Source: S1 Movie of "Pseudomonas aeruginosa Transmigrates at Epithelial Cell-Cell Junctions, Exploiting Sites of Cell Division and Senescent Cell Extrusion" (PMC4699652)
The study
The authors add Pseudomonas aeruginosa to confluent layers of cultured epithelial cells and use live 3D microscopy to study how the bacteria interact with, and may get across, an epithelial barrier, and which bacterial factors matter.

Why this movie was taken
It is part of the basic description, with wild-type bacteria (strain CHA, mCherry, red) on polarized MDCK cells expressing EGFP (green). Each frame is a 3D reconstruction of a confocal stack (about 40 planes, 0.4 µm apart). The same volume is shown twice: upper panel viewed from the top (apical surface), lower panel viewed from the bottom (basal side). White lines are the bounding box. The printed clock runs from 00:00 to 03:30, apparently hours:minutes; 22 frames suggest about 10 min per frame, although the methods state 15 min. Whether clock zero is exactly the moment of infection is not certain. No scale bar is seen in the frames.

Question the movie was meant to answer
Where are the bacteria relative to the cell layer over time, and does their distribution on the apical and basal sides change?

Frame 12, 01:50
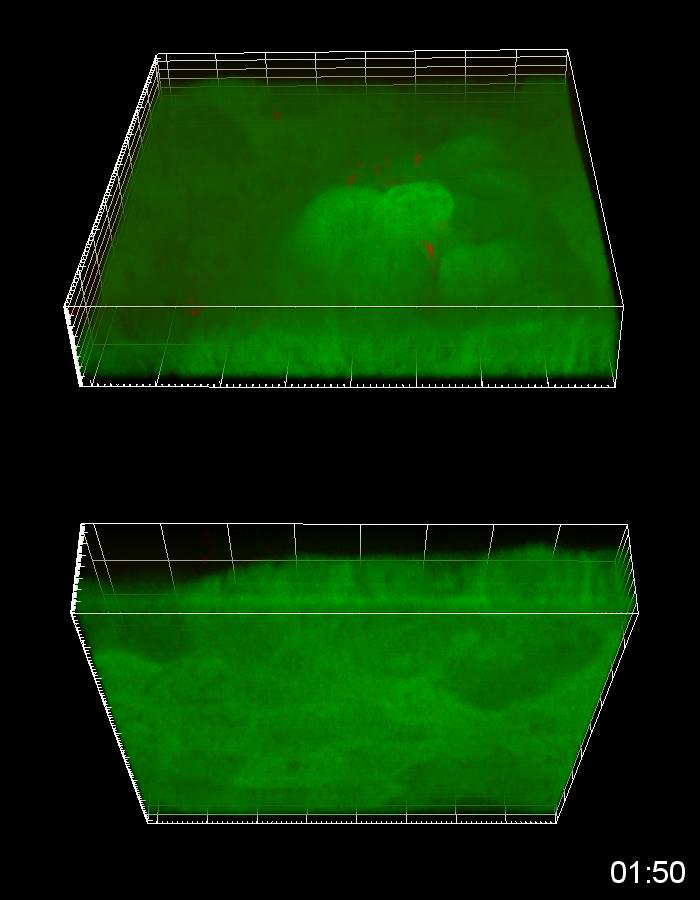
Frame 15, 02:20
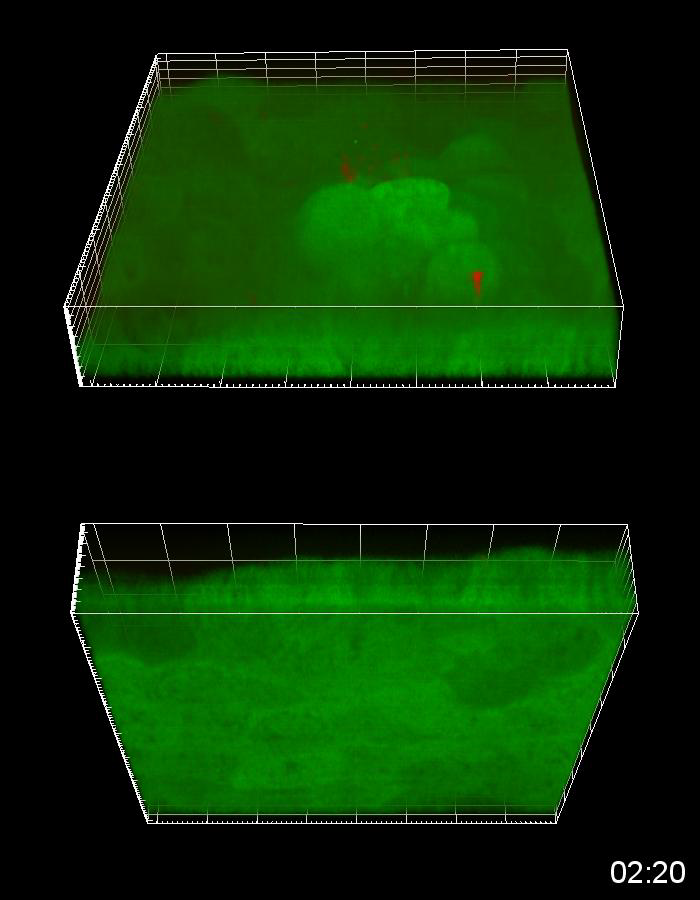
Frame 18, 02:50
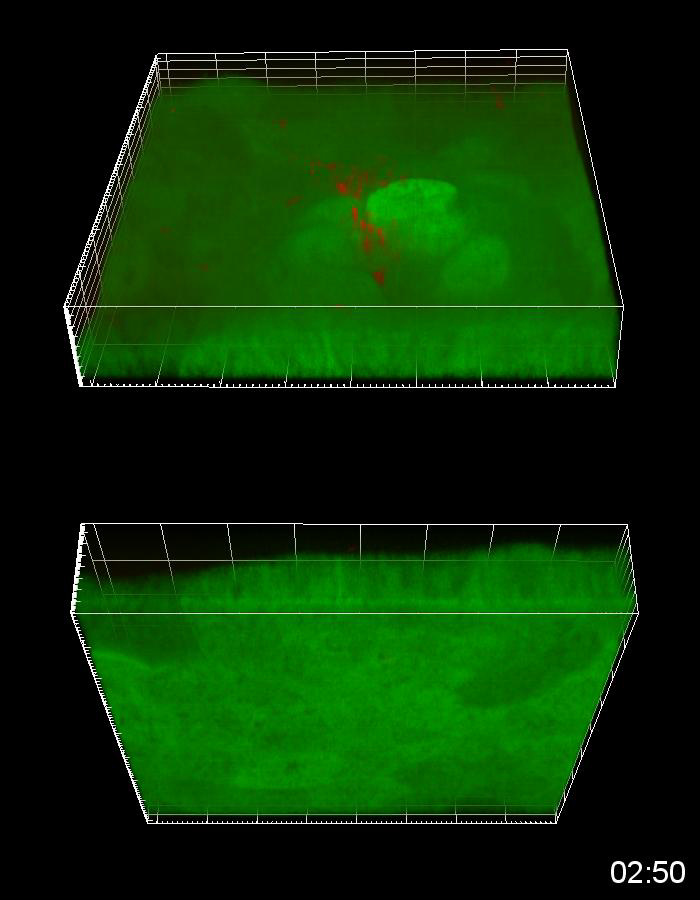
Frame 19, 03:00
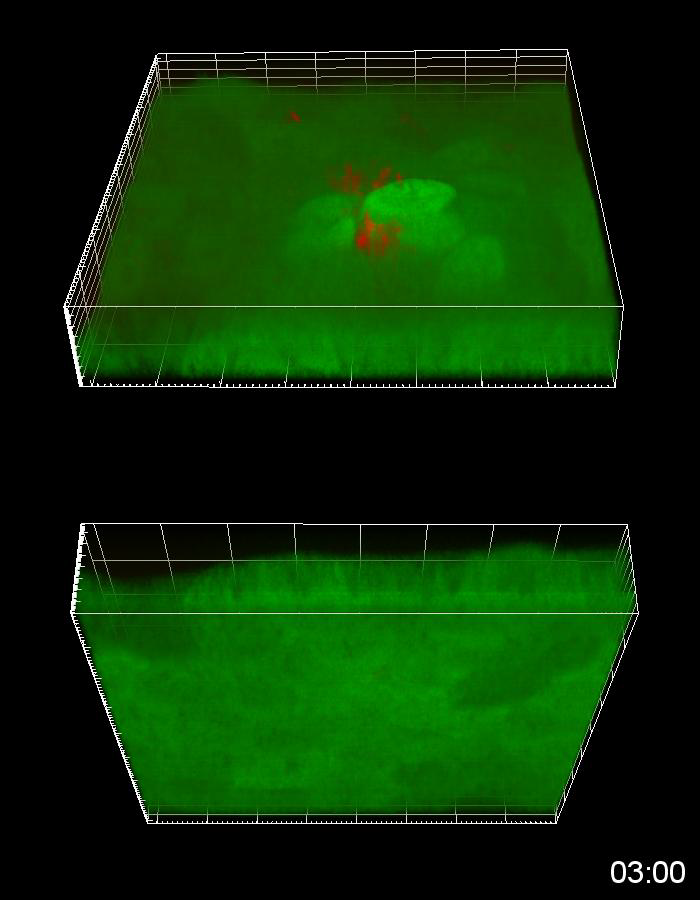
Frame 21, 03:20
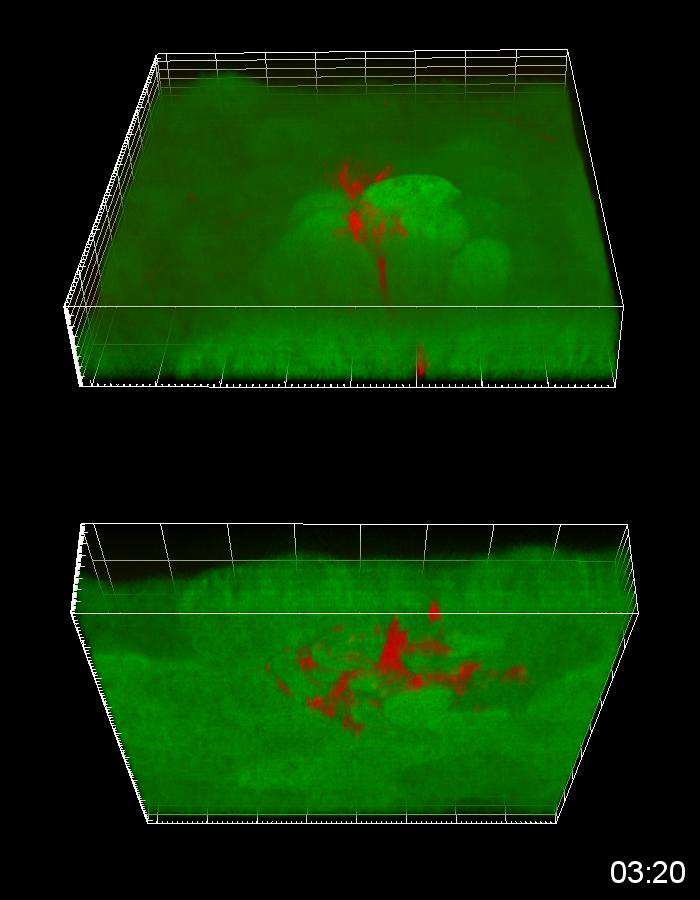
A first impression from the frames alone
Bacteria occupy the same cleft twice before it becomes the crossing site. Seen: mCherry fills the cleft at 01:40-01:50, disappears from view by 02:10 as cells bulge into the gap, returns as many streaks at 02:40, and a column descends from this cleft region at 03:10. Inference: the first visit failed or was resealed, and the site stayed attractive or weakened for about half an hour. Bacteria may have primed it (toxins, deposited adhesins, a few hidden survivors), or the cells may simply reopen there by themselves. Known from other work: P. aeruginosa exploits places where cell contacts are briefly lost. A visible failed attempt followed by success at the same place would add repair and memory to that picture.

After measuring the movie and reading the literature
Early bacterial visit was in a neighbouring cleft
In one movie, bacteria entered a groove in a bulging cell cluster about an hour and a half before the layer was crossed, but that groove appears to be roughly one cell width from the one they finally used, so a failed first attempt at the same spot is not shown.

Did bacteria try one junction, get shut out, and return to the same junction? That would imply repair and memory. The decisive tests (z-slices, a junction marker, many bulges) cannot be run here; this is one bulge and one crossing.

The early visit is real. In 3 of 3 frames from 01:40 to 02:00 a red streak lies in a groove beside the right-hand lobe, with none there before and none at 02:10-02:30. At 02:40 many streaks appear, and at 03:10 a column descends, with the first basal red in the same frame.

The two grooves do not appear to be the same. The first red touches the right lobe's left edge. In 5 of 5 later frames, 02:50-03:30, no red lies beside that edge at the working threshold, while the red mass and column lie mostly 45-100 pixels to the left. Before the crossing, two notches already coexist in 20 of 24 intensity profiles. In box coordinates the first visit is at x=0.66-0.67, the column at 0.55-0.58 and the basal exit at 0.57, about one cell width.

Some measurements speak against this. At 02:40 red spans the whole valley: most of it lies between the two sites and about 14% beside the old edge. At 02:30 the right notch sits nearly 20 pixels further left and several edges compete. Cells were rearranging in this interval, so 'different boundary' is an inference from outlines, at about 0.7.

Repair and memory have no positive evidence. No basal red appears before 03:10, so no breach is seen at the first visit. What opened either groove, and whether bacteria left or were hidden, is untested. A brighter mark on the lobe at 02:20 also came to nothing.

The paper describes crossing at clefts from division or extrusion, one bacterium then many, with most such sites unused; it prints this movie at 0, 3 and 3.5 h only. I found no mention of returns. S3 and S4, sampled at 15 min, show no clear earlier visit, which is weak evidence.

One lead remains. A small cluster stood behind the dome/cap notch in 12 of 12 frames 5-16, against at most 5 of 12 in 212 windows elsewhere, and later looked continuous with the crossing. The authors say apical aggregates never triggered crossing, and binding to extruded dying cells is published (PMC5158079). One projected movie cannot decide it.

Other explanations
1) Same junction visited twice, first attempt resealed, site primed. For: same bulge, one cell apart; streaks at 02:40 span both areas; boundary tracking is ambiguous at 02:30. Against: two notches coexist, old edge empty in 5 of 5 crossing frames; no basal red before 03:10, so nothing shows a breach that needed repair. Same boundary about 0.15; with memory or repair at most 0.05. These are judgements, not computed.
2) The persistent cluster behind the bulge supplied the crossing bacteria or marked a weak or dying cell. For: 12 of 12 frames 5-16, later continuous in view. Against: the paper states apical aggregates never triggered crossing and did not match crossing sites (Fig 3C); continuity is in projection only. About 0.12; compatible with the best reading.
3) Bacteria hidden under opaque green at 02:10-02:30. Cannot be excluded without slices; affects the 'disappearance', not the separation of the positions.
4) Transient chance visits: a brighter mark on the side lobe at 02:20 (21,749) was gone in the next frame and was not the crossing site.

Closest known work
Nearest: PMC4699652 (source, opened and read in part): same movie, cleft crossing, leader then cohort, most division/death sites not exploited, aggregates said to be unrelated to crossing; no earlier visit discussed. PMC5158079 (opened at passages): P. aeruginosa binds almost only at multicellular junctions, on extruded apoptotic MDCK cells; could explain the standing cluster; its authors saw no transmigration. PMC5770805 (opened at passages): review; transient E-cadherin loss lets one bacterium in, then a cohort; repair may help crossing. PMC10062669 (opened at passages): review of access at division, extrusion, injury, repair. PMC2869327 (abstract only): Listeria at junctions left by extrusion. Searches on repeated attempts or resealing gave no matching title or abstract. What is left as new: nothing established; only the uncounted lead about the standing cluster.

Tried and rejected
A strict red threshold missed faint early bacteria, so background-subtracted measures were used, which find the obvious late column as positive control. A first version returned nothing. The constant blob at (388,306) in a check is the box line. Matching S1 to Fig 2A by rectifying the box faces was inconclusive. The single-band edge track was repeated in four bands: agrees within a few pixels in frames 11, 12, 14 and mostly in 18-22, but is ambiguous in frames 16-17. Clock advances 10 min per frame although Methods say 15 min; times are from the clock.

